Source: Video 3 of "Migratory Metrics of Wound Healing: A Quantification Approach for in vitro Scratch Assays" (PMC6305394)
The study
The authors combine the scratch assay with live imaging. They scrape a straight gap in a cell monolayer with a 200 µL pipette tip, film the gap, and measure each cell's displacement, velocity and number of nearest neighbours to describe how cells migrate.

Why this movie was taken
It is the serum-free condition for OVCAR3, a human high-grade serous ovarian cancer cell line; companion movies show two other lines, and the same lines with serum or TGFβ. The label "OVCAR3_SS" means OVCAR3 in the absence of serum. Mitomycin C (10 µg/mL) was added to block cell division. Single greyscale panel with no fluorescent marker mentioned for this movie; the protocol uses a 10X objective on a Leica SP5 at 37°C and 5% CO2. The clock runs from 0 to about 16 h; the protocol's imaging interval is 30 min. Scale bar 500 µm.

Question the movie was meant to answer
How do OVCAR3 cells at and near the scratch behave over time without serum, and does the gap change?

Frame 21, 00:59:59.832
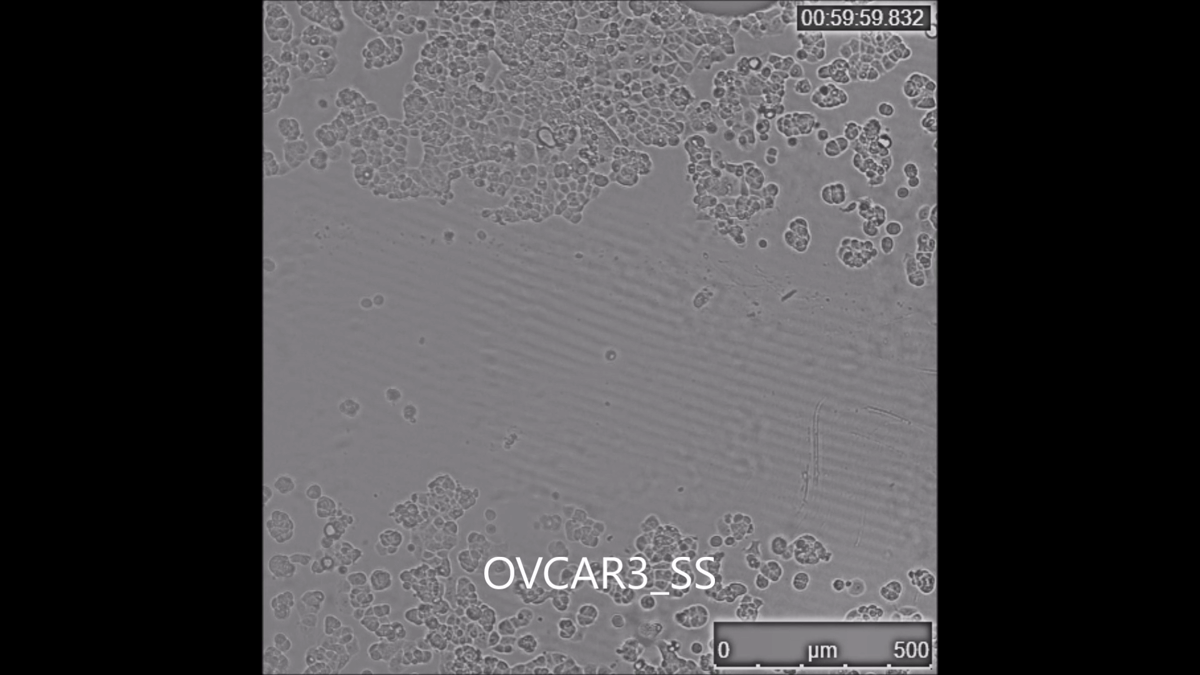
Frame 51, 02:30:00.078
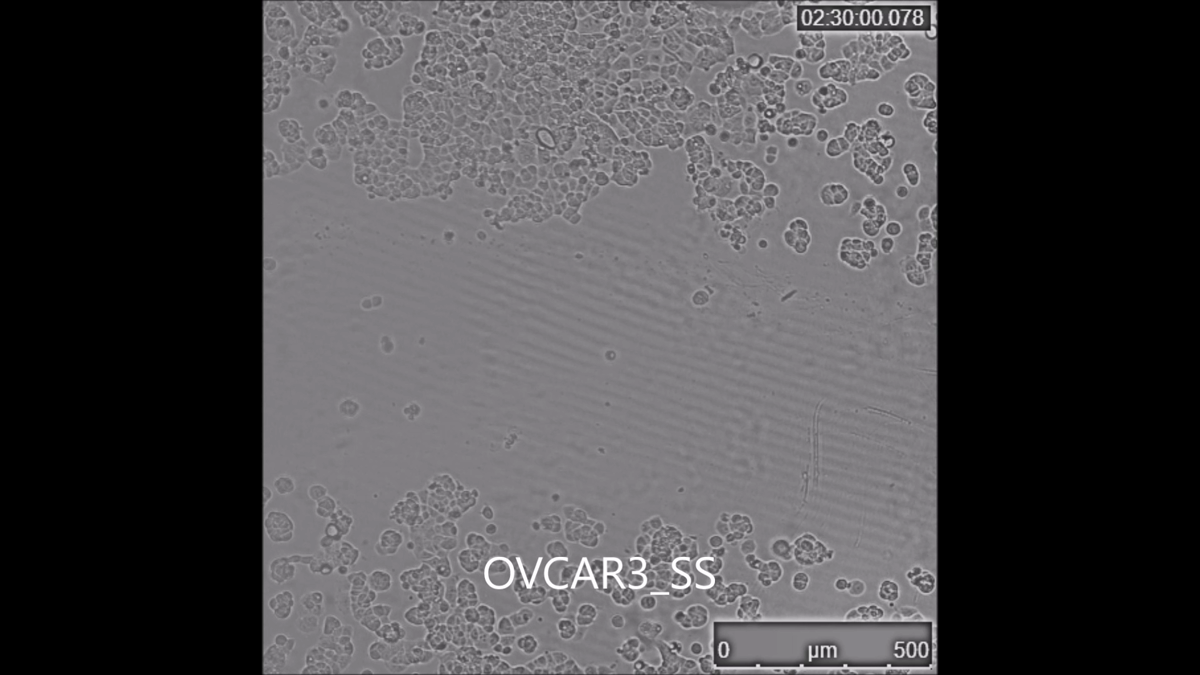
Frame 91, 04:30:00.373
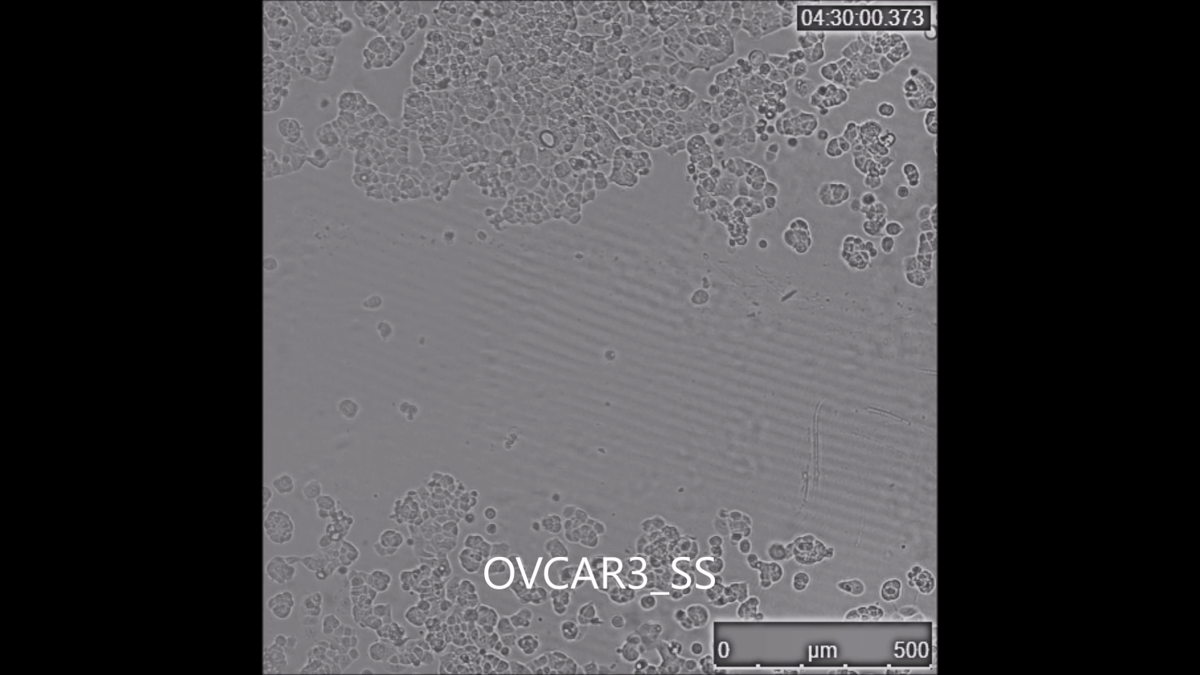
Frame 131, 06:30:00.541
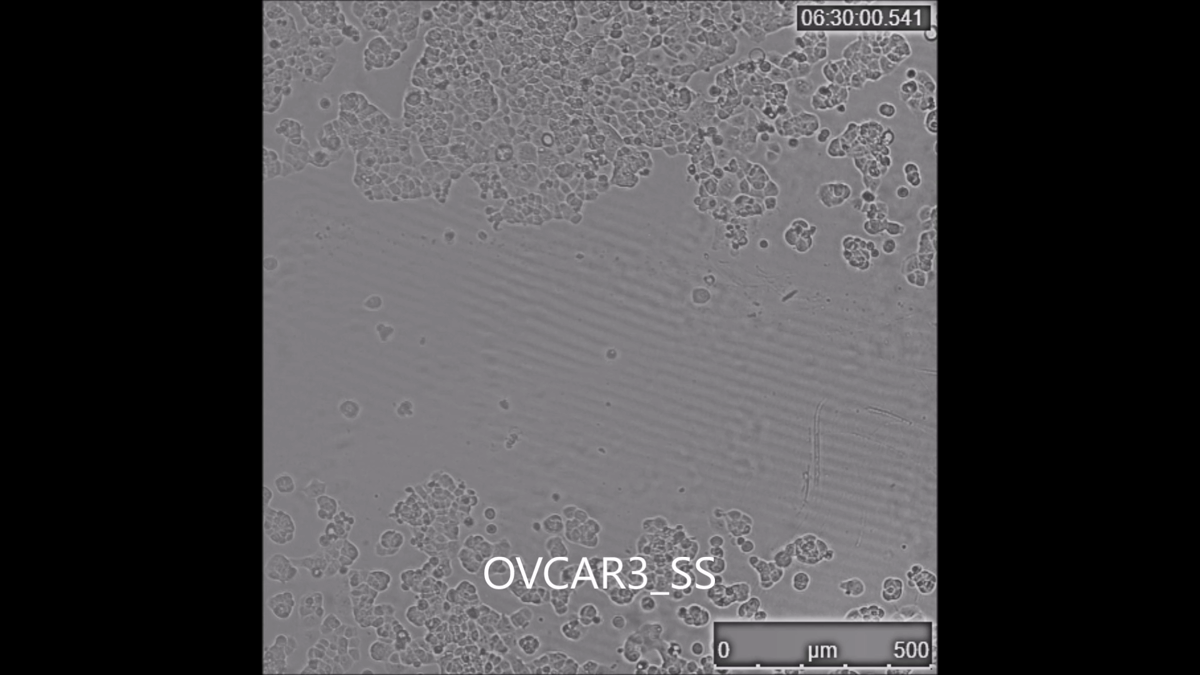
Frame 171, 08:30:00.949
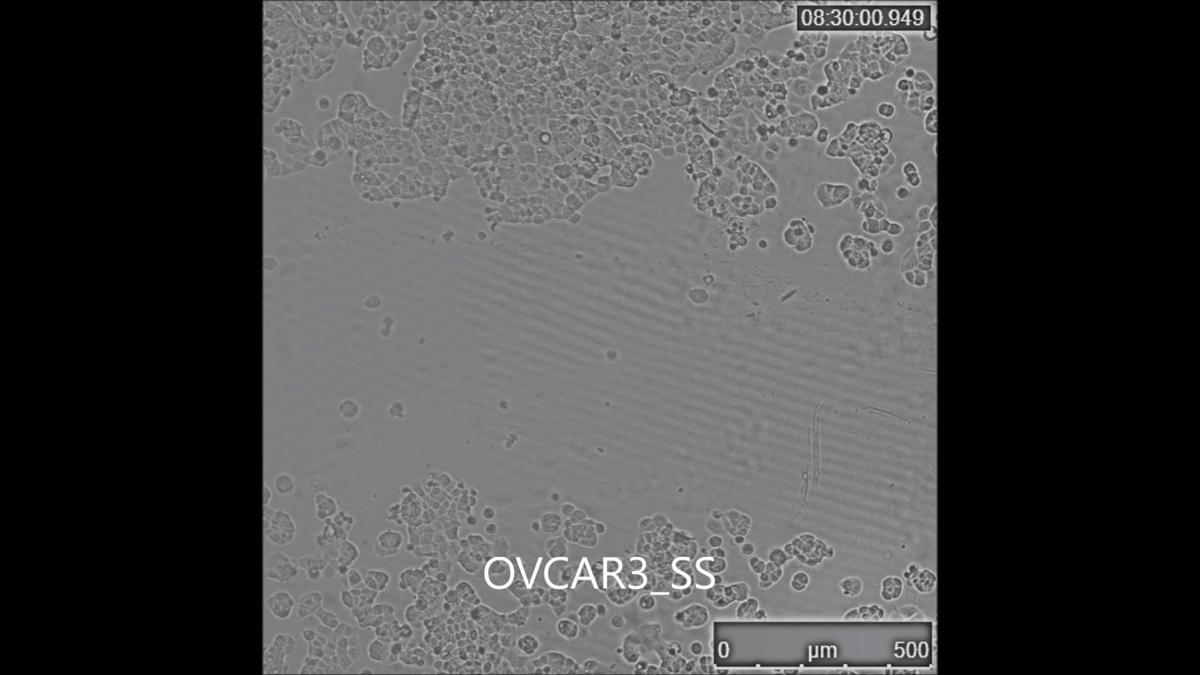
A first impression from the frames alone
A concave inlet also fills, hinting at curvature-dependent closure. Seen: the bare inlet between the sheet and its side lobe, on the side away from the flanking island, narrows over hours and is much reduced by the end. Recesses between the sheet and the flanking island also partly fill. The convex and straight gap-facing edges barely move. Inference: tissue line tension or contraction pulls concave edges together and opposes outward growth, so the tissue smooths its outline without gaining much net territory. The inlet is open, so this would extend the hole result beyond fully enclosed spaces. Cells entering from outside the field could contribute.

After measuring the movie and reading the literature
Hollows in a stalled cell sheet partly fill
In one serum-starved ovarian cancer cell layer that hardly enters its scratch, most inward-curving bits of bare pocket behind the edge (19 of 27) moved in slightly over 16 hours, an ordinary behaviour of cell sheets whose cause was not tested here.

The reader saw a bare inlet behind a side lobe of the OVCAR3 sheet narrow while the scratch-facing margins hardly moved, and suggested tension pulling concave edges together.

First, what is missing or went against this. Tension cannot be tested: there is no actin or myosin label, force measurement or inhibitor. The interior curvature effect was not robust in 0 of 2 other OVCAR3 movies: in serum it falls below an even-spreading model at two of three thresholds, and with TGFβ its interval includes zero. On the scratch-facing edge of this movie it depends on threshold (0.03 to 0.44). The interior correlation sits in the first 8 h, yet the inlet itself shrinks mainly later, and within the inlet curvature predicts movement only later.

What is seen. The one inlet loses 16-31% of its bare area over 16 h and stays open. Drift is under a pixel. The recess by the island loses 6-7%; the main gap changes by about 1%. The same method detects near-complete closure in A4, so it can see movement.

In this movie, 19 of 27 concave interior stretches moved in by more than 5 µm, against 0 of 8 flat ones (13 of 23 and 4 of 15 at a lower threshold); only one interior convex stretch exists, so that contrast is untested. Interior rank correlation is 0.42-0.45, against 0.13-0.25 for even spreading, though the lower interval ends reach that range. At the serum scratch edge the effect is robust (0.46-0.50), but the contrast is convex (0 of 10 advance) against the rest (flat 6 of 7, concave 7 of 11). With TGFβ the scratch edge shows no curvature effect. Bare pockets shrink in 3 of 3 OVCAR3 movies: 5 of 5, 10 of 10 and 9 of 9 pockets.

The likeliest account is that domed clusters flatten, spread and bridge corners. The inlet gains from all walls, the apex giving about 22%, mostly from inside the field. Differences between scraped and interior substrate remain a confounder.

The paper plots the stalled scratch (Figure 5A) and places OVCAR3 among passive collective migrators (Figures 6E, S3), but reports no pockets or curvature in what I read or viewed. Curvature-dependent closure is established in MDCK and fly wounds and in naturally arising gaps. What remains new is only a weak case in another cell line.

Verdict: observation partly confirmed, curvature partly supported in one movie, tension untested, novelty low.

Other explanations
1. Curvature-dependent contractile tension: for, concave over flat inside (19/27 v 0/8), robust serum gap correlation, stalled convex fronts in serum (0/10); against, the failures listed above. In serum, flat gap sites advance as often as concave ones (6/7 v 7/11), so the contrast there is convex against the rest. About 30% as contributor, 15% as main cause.
2. Scratched side against interior (scraped substrate, damaged edge cells, pressure from behind): for, pockets fill in 3 of 3 OVCAR3 movies while the main-movie gap barely changes; against, gap-edge concave sites also advance (3/3 at threshold 5 here). Substrate not measured. About 35% as main contributor.
3. Pure geometry of even outward spreading: for, null exceeds the measured interior correlation in serum at 2 of 3 thresholds; against, in the main movie interior flat sites do not advance (0/8) and the null is lower. About 25%.
4. Cells from outside the field: upper-left clusters gave about 22% of inlet gain, walls and lobe inside the field about 69%. Push from off-frame not excluded. About 10%.
5. Artefact: drift at most 0.7 px and shrinkage at all thresholds; size depends on threshold. About 7% for shrinkage; much higher for the gap-edge curvature effect in this movie.
Percentages overlap; causes can act together.

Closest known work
PMC4510701 (Gap geometry dictates epithelial closure efficiency; opened in passages), nearest: in patterned MDCK gaps and fly wounds, concave tissue margins advance faster and carry actomyosin cables; protruding regions wait; blocking Arp2/3 gives smoothing, still flat edges and retreating protrusions. Same here: concave interior sites advance, flat ones stay. Different: ovarian cancer line, irregular partly open pockets, weak effect, no molecular test. Its gaps mix convex and concave edges, so curvature dependence was already not limited to round holes. Left as new: only the cell line and the stalled, serum-free setting.
PMC12527913 (edge curvature and endoplasmic reticulum; opened in passages): purse-string at concave, lamellipodia at convex edges, also in naturally arising gaps.
PMC10482382 and PMC4831833 (abstracts only): actin cables at concave fronts; edge speed depends on confining geometry.
An OVCAR3-specific search gave no match.

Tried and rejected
First curvature run included debris and took curvature and start position from the same frame; repeated with larger tissue, earlier curvature and later start. OVCA420: confluent tissue marked as bare, discarded. A4: scratch closes (592,374 to 7,863 µm²), so the method sees closure, but gives no curvature test. Null unreliable for TGFβ interior pockets, which close. Late TGFβ debris inflates coverage there. Perimeter too threshold-dependent. Pocket loss is overlap with the starting outline, so it includes edge displacement.

